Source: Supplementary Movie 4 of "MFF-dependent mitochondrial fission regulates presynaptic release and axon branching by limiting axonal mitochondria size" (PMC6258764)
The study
The authors knock down mitochondrial fission factor (MFF), an outer-membrane receptor for the fission protein Drp1, in mouse cortical pyramidal neurons, and test what it does to mitochondria and presynaptic function in axons.

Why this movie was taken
It compares calcium inside axonal mitochondria during evoked activity in two conditions. Neurons were electroporated at E15.5, cultured, and imaged live at 17-23 days in vitro. After a title card, the left panel is control shRNA and the right panel is MFF shRNA. The signal, shown in greyscale in the frame seen, is mt-GCaMP5G, a calcium sensor in the mitochondrial matrix (brighter when matrix calcium rises). A presynaptic marker and a constitutive mitochondrial marker were co-expressed in these experiments but are not labelled here. The stimulus, labelled in magenta, is 20 action potentials at 10 Hz from an electrode near the axon. The methods give frame intervals of 100 or 500 ms; which applies here is not stated. A clock in ms is printed top right; the last frame seen reads 2900 ms. Scale bar 5 µm.

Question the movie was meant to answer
Does calcium in axonal mitochondria change with stimulation, where and when, and does this differ between control and MFF knockdown?

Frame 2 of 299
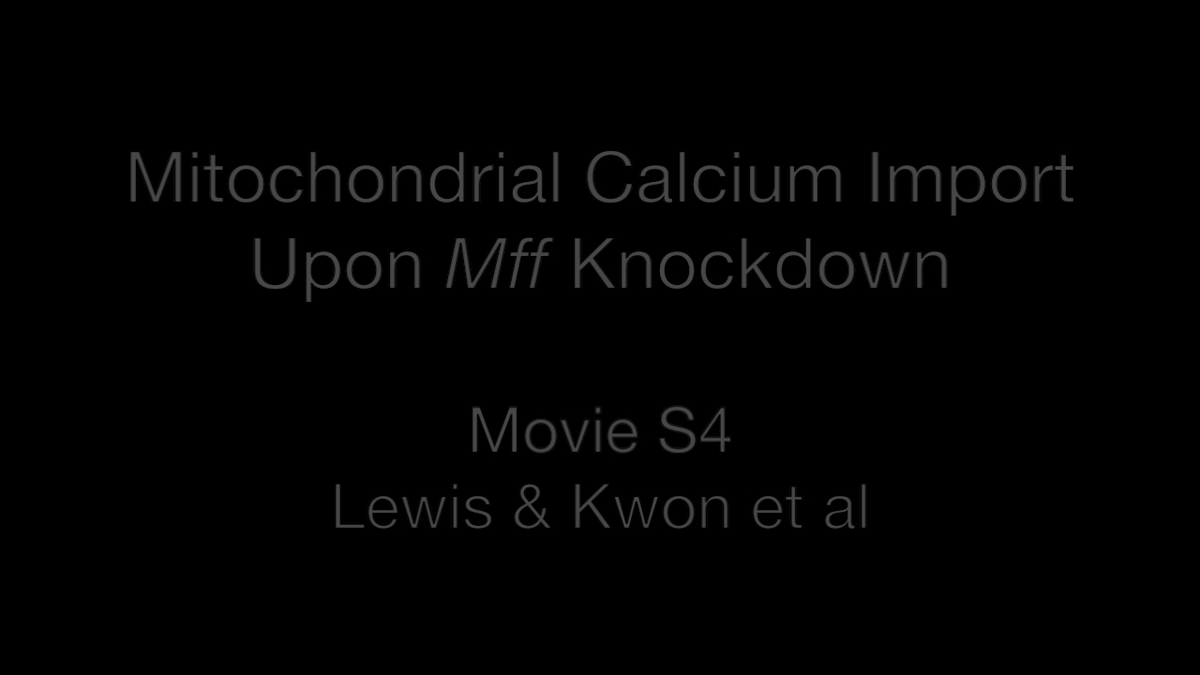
The system is the axon of a mouse cortical pyramidal neuron, in which mitochondria sit along a thin shaft, many of them parked at presynaptic boutons. From other work, each action potential opens voltage-gated calcium channels at the bouton, and the calcium that enters triggers vesicle release. Nearby mitochondria take up part of that calcium through the uniporter (MCU) in their inner membrane, driven by the matrix's negative potential, then release it more slowly through exchangers. This uptake can boost ATP production and also limits how much calcium stays in the bouton. Axonal mitochondria in these neurons are normally short, and MFF helps keep them so by recruiting Drp1 to the outer membrane, where it constricts and divides them. Losing MFF should therefore leave longer mitochondria with more matrix, and probably more total capacity to absorb calcium.

The experiment asks whether 20 action potentials over about two seconds raise matrix calcium, reported by mt-GCaMP5G, and whether MFF knockdown changes the size, spread or duration of that rise. The sensor reports concentration, so a larger matrix could take up more calcium without glowing brighter at any one point.

Only the title card is showing, so no axon is visible yet and neither the resting calcium nor the mitochondrial length can be judged.

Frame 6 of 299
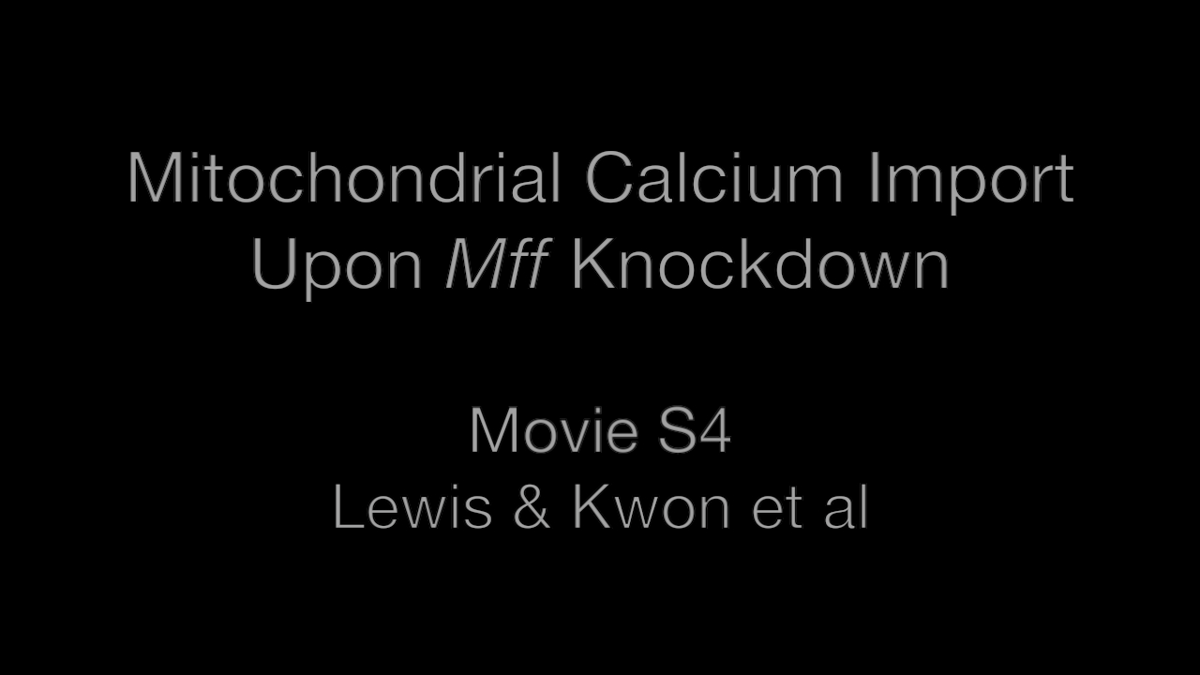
The axons and their mitochondria are still not in view: only the title card is on screen, and its text is just fading in. Nothing can yet be said about resting matrix calcium, mitochondrial length or any response in either condition, and no stimulus has been given on screen.

The card does name the process under test as mitochondrial calcium import, so the rise to look for is uniporter-driven entry into the matrix. mt-GCaMP5G, however, reports the net balance of import, buffering and extrusion. A brighter matrix during the spike train would therefore fit import outpacing export, while a slow decline afterwards would mostly reflect extrusion. The baseline before the stimulus will matter most when the axons appear, because the two conditions can be compared only relative to their own resting signal.

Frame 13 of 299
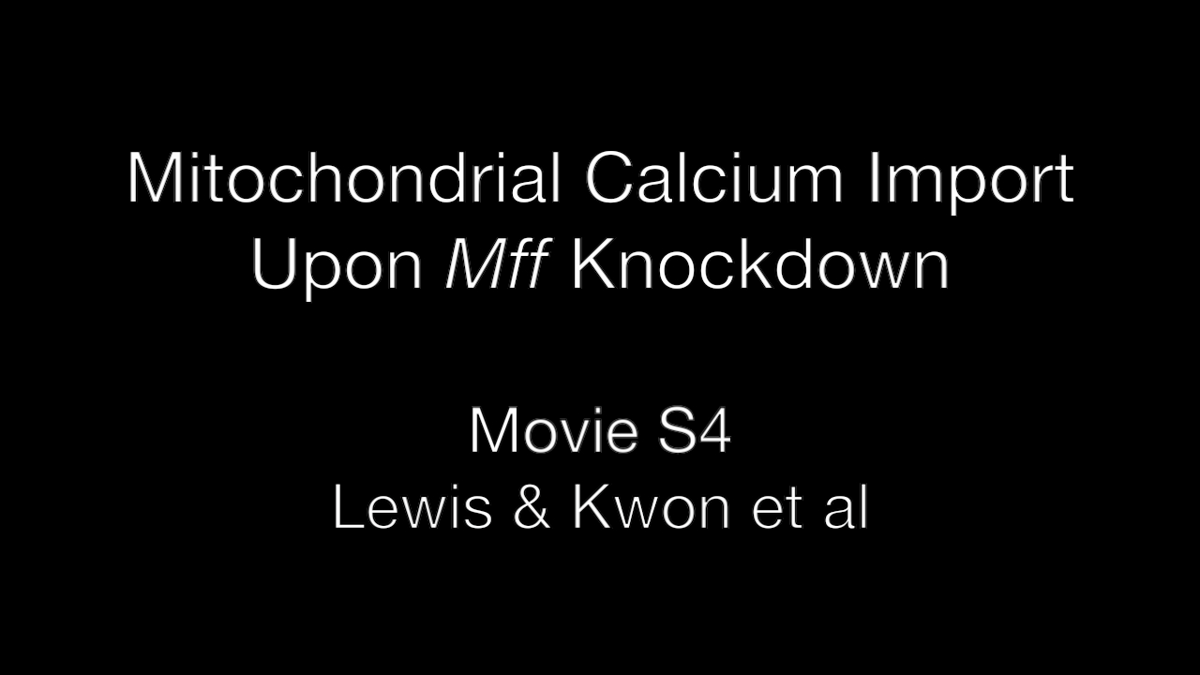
The axons are still out of view, because the title card has only finished fading in, so this interval adds no evidence about matrix calcium, mitochondrial length or the response to stimulation in either condition. The brightening on screen is lettering, not mt-GCaMP5G.

When the axons do appear, one point will matter for interpreting any rise. The uniporter has a low affinity for calcium, and in other cells its MICU1/MICU2 gatekeepers keep it mostly closed at resting cytosolic levels; in presynaptic mitochondria, MICU3 is reported to lower that threshold. Import should therefore probably be strongest where a mitochondrion lies close to the calcium channels of a bouton. In a long MFF-deficient mitochondrion, calcium might enter near the bouton and then spread along a continuous matrix, or enter along its whole length. The timing of brightening along a single organelle could help separate these, if the frame interval is short enough.

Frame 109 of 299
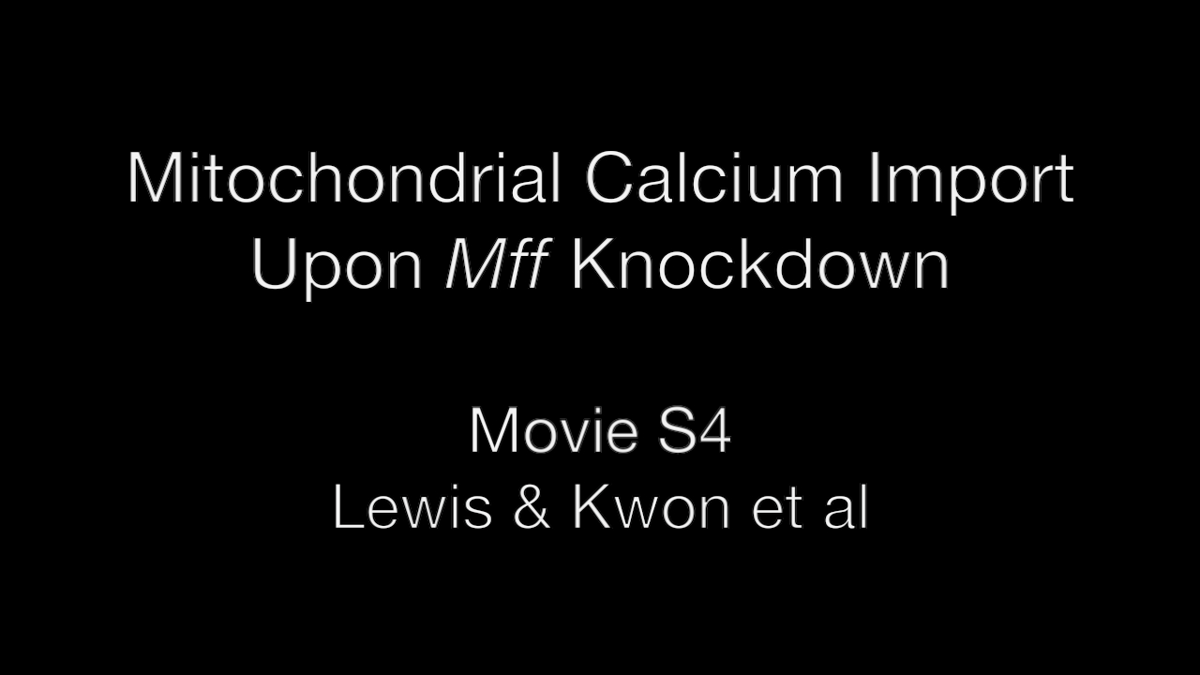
The axons have still not been shown: the title card persists and its lettering is only beginning to dim, so this interval says nothing about matrix calcium, mitochondrial length or the response in either condition. These frames are not a resting baseline either, because no mt-GCaMP5G signal has been recorded in them; the neurons' own time course should be read from the printed millisecond clock once it appears.

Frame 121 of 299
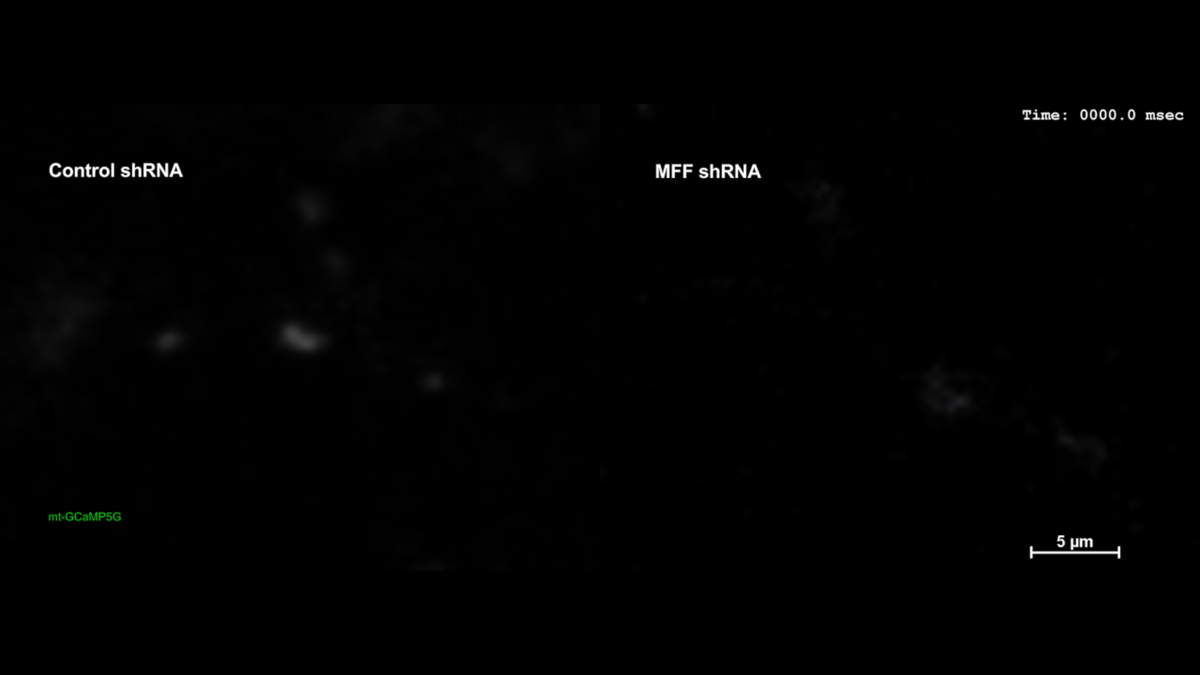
The mitochondria of both axons are now visible at rest: the clock reads 0 ms, no stimulus is marked, and mt-GCaMP5G is dim. This fits low matrix calcium, with the uniporter probably mostly closed and exchangers removing the little that leaks in.

In the control axon, the signal sits in a few separate spots, most 1 to 2 µm long and the brightest nearly 3 µm, as expected for short mitochondria spaced along a shaft. The MFF-knockdown axon shows only faint, mottled patches of about 3 µm, with dark gaps between them. Those gaps do not show that its mitochondria are short or separate, because GCaMP5G barely fluoresces at low calcium and a long organelle could lie mostly unseen. A rise in matrix calcium may reveal its full extent.

The brighter control spots do not establish higher resting calcium, since sensor expression and display scaling could differ. Each mitochondrion is best compared with its own starting level.

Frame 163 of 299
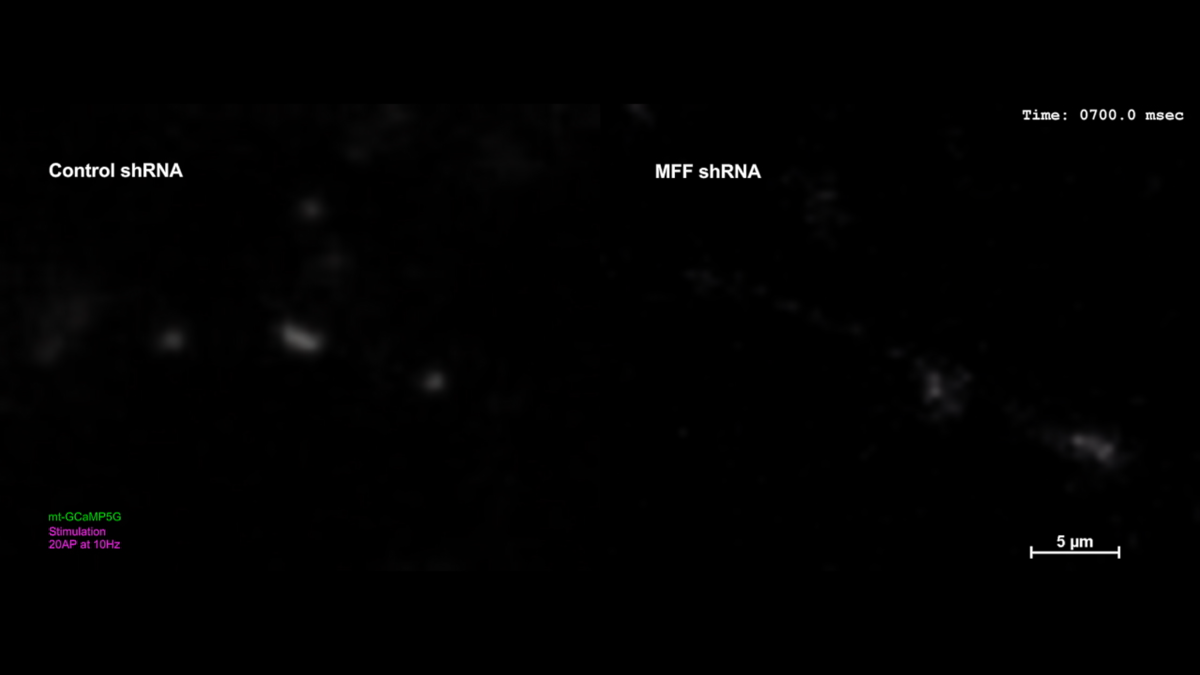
Calcium has begun to enter the mitochondrial matrix almost as soon as the train starts: stimulation is unmarked at 500 ms and marked from 600 ms, so by 700 ms only the first one to three action potentials have fired. Spikes probably opened bouton calcium channels, and local calcium rose enough to open the uniporter.

In the MFF-knockdown axon, the mitochondrial patch nearest one end, which only flickered at rest, starts to brighten at 600 ms and is clearly brighter along about 2 to 3 µm by 700 ms. The larger patch beside it rises less, only a little beyond its resting flicker. A faint beaded line of mt-GCaMP5G, roughly 12 µm long, also emerges along the shaft leading away from that larger patch, on a track that was almost dark at rest and is now several times brighter. This supports the idea that the dark gaps hid matrix, though the signal cannot show whether it is one long organelle or several.

Control mitochondria stay discrete; the smallest of the three in line brightens modestly, and the others hardly exceed their resting flicker. It is too early to compare peak or total uptake. The 100 ms clock steps are too coarse to separate entry along the whole length from spread within the matrix.

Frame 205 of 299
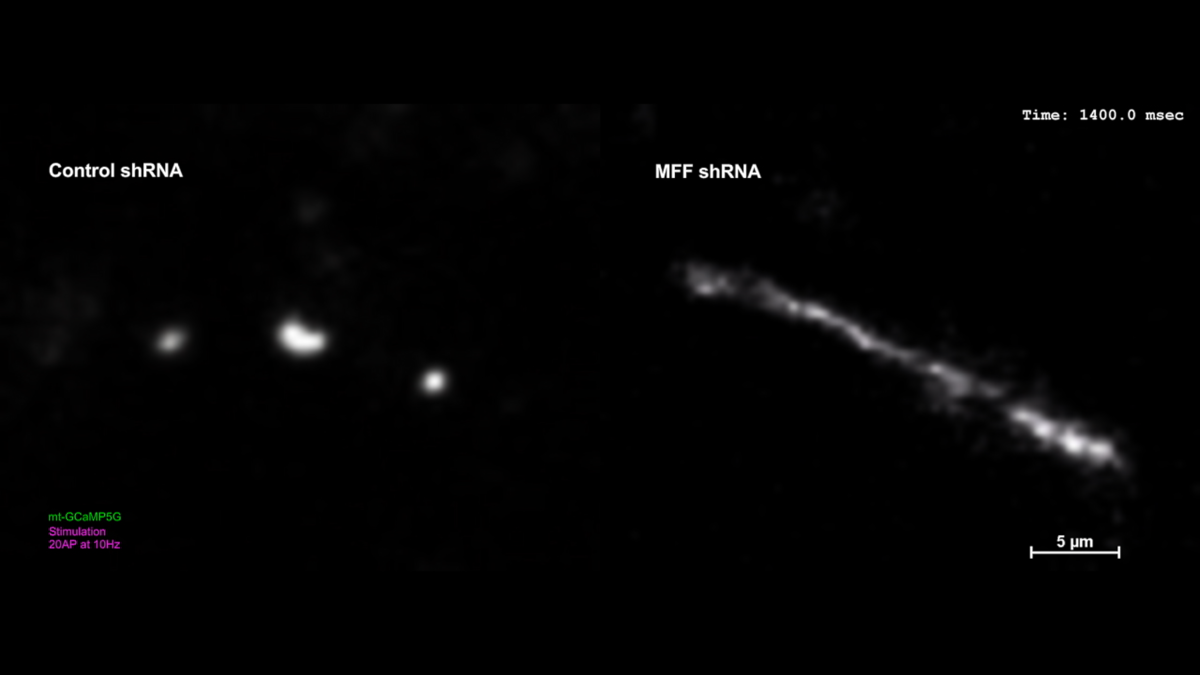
Calcium import now outpaces extrusion in both axons, after roughly eight or nine action potentials. Three control mitochondria brighten in place: the smallest and the largest climb steeply from about 800 ms, the third late and weakly. The dim spots off their line stay near rest, perhaps because their local calcium rose less.

In the MFF-knockdown axon, matrix calcium rises first in a segment about 7 µm long at one end, beginning at its outer tip and mostly between 800 and 1000 ms. It then levels off while the remaining 20 µm of shaft climbs through 1400 ms. That whole shaft glows faintly by 900 ms, but the steep rise comes first beside the segment, at about 1050 ms, and reaches the outer 10 µm together at about 1150 to 1200 ms. From the tip of the segment, the steep rise thus advances nearly 15 µm in about a third of a second. That is probably too fast for calcium diffusing through a buffered matrix. With the faint early glow along the whole shaft, it fits entry at many sites that gathers pace later with distance, or separate mitochondria loading in sequence; a dim stretch remains between the segment and the shaft.

The knockdown axon engages far more matrix, probably absorbing more calcium in total, but brightness cannot be compared directly between conditions.

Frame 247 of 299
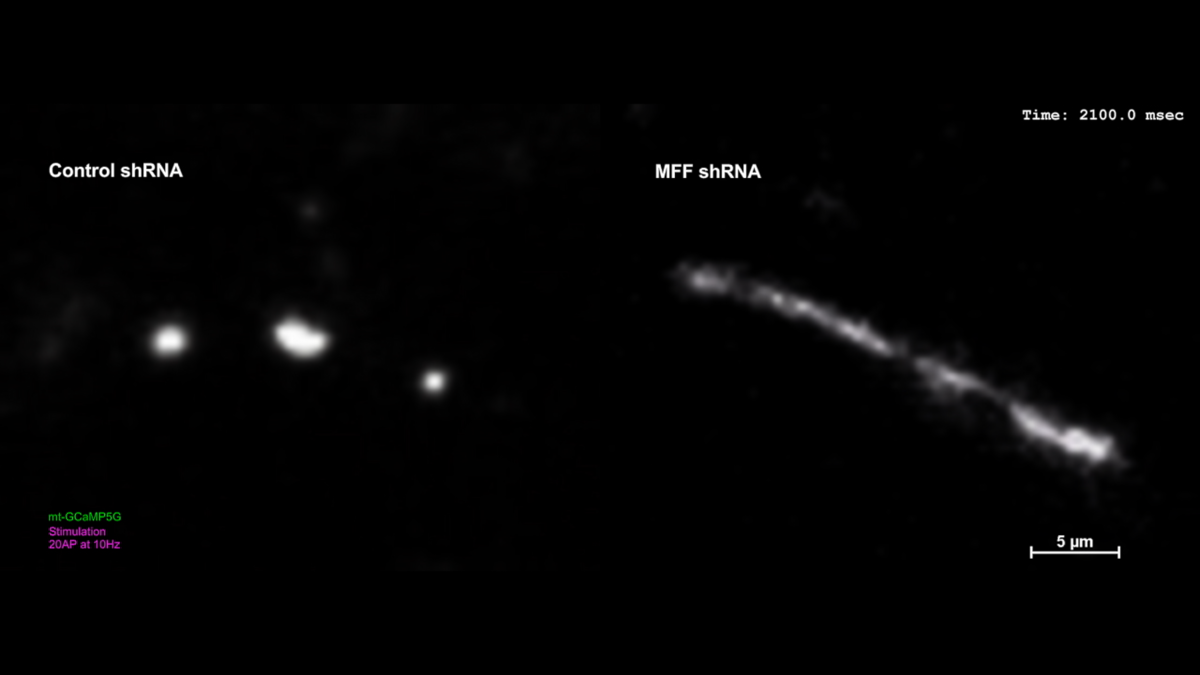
Calcium import in the MFF-knockdown axon now seems to be roughly balanced by extrusion and matrix buffering, though the train is still marked and about 15 of its 20 spikes have fired. Its roughly 27 µm stretch of mt-GCaMP5G gains only about a tenth along the shaft by 1500 ms and then holds to 2100 ms, with only beaded flicker. Because that stretch is almost entirely below the display maximum, its plateau is probably real. The dim stretch before the end segment varies from frame to frame but never goes dark, and other parts of the shaft are nearly as dim. Whether the matrix is continuous there remains unresolved, because blur from the ends of two neighbouring mitochondria could bridge a narrow gap.

Control mitochondria differ. The one that loaded late keeps filling until about 2000 ms. The largest also keeps loading until about 1800 ms: its centre is clipped to white, but its unclipped margin goes on brightening, so its wider outline reflects more calcium and need not mean swelling. The smallest holds its level, and the dim spots off their line stay near rest. Separate mitochondria on one axon thus fill on their own schedules, perhaps because their local calcium crosses the uniporter's threshold at different times.

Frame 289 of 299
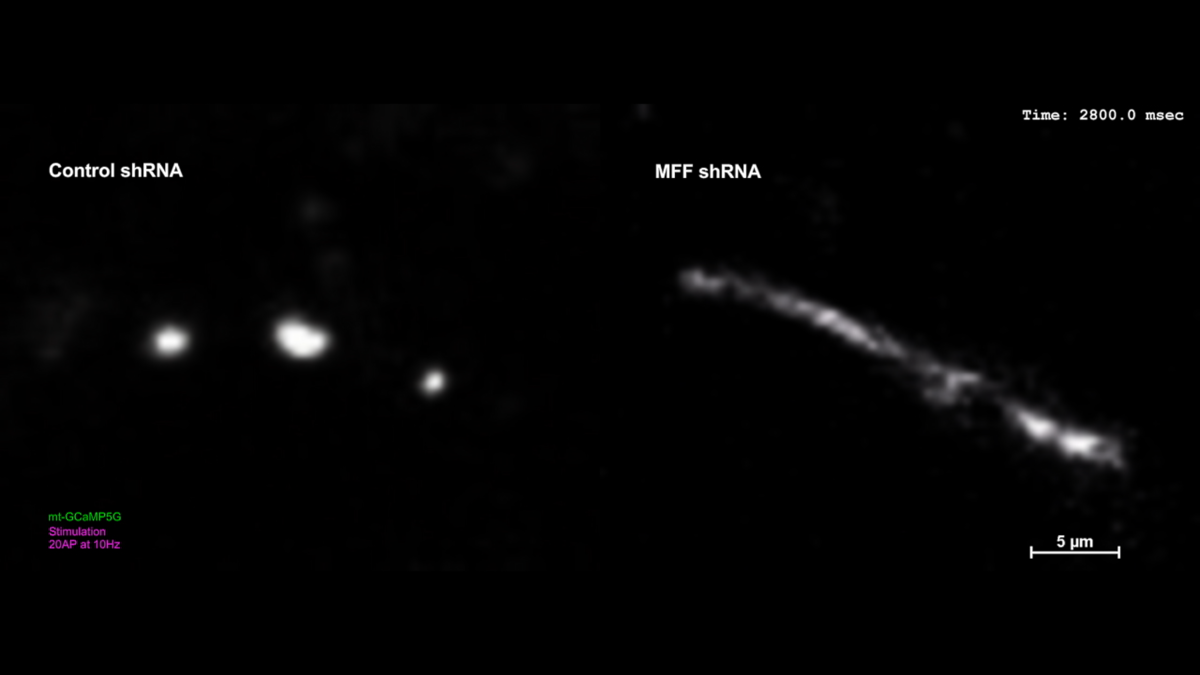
The mitochondria of both axons keep most of their calcium load, although the spike train has probably ended. A train that began between 500 and 600 ms should deliver its last spike by about 2400 to 2500 ms, so the label still showing at 2800 ms does not mark continuing spikes. Import should be waning, yet mt-GCaMP5G stays high in the three responding control mitochondria and along most of the roughly 27 µm knockdown stretch, where changes stay within flicker. The smallest control mitochondrion slips by several per cent, too little to separate release from bleaching. The matrix is probably unloading slowly: after 10 spikes at 10 Hz, axonal mitochondria of cortical neurons lose matrix calcium with a time constant of about 20 s (PMC13538658), and phosphate buffering also holds calcium. At that pace only about 2% would leave in the 300 to 400 ms since the last spike. The sensor's own unbinding adds lag. The hold is therefore expected and does not show impaired extrusion or a difference between conditions.

In the knockdown axon, the middle of the stretch stays dimmer and wider than the shaft. This could be matrix spread within a bouton or lying out of focus. The dim stretch before the end segment persists without going dark, leaving continuity unresolved.

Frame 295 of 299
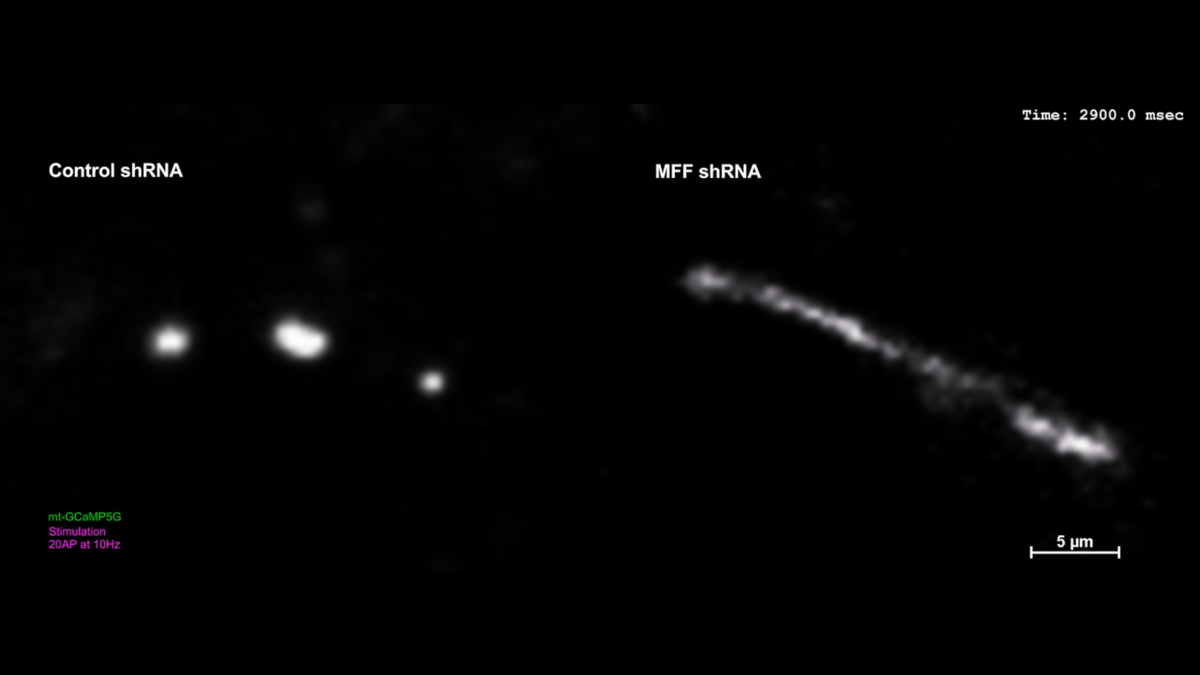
The mitochondria of both axons stay loaded through this last 100 ms step, so the movie ends before the matrix visibly returns to rest. mt-GCaMP5G remains high in the three responding control mitochondria and along the roughly 27 µm knockdown stretch. The smallest control mitochondrion, the shaft's beads and the lower segment shift slightly, but no more than between earlier neighbouring frames, so neither calcium release nor movement of the organelles is shown.

Over the whole record, stimulation raised matrix calcium in both conditions: at separate, short mitochondria in the control axon, and along a far longer extent of matrix in the MFF-knockdown axon. That fits loss of Drp1-driven division leaving each mitochondrion with more volume, and probably more uniporters, to take up presynaptic calcium. With one axon each and no bouton or cytosolic calcium signal, the movie cannot show how much calcium that removes from the terminal, or whether recovery differs. The break before the lower segment remains unexplained.

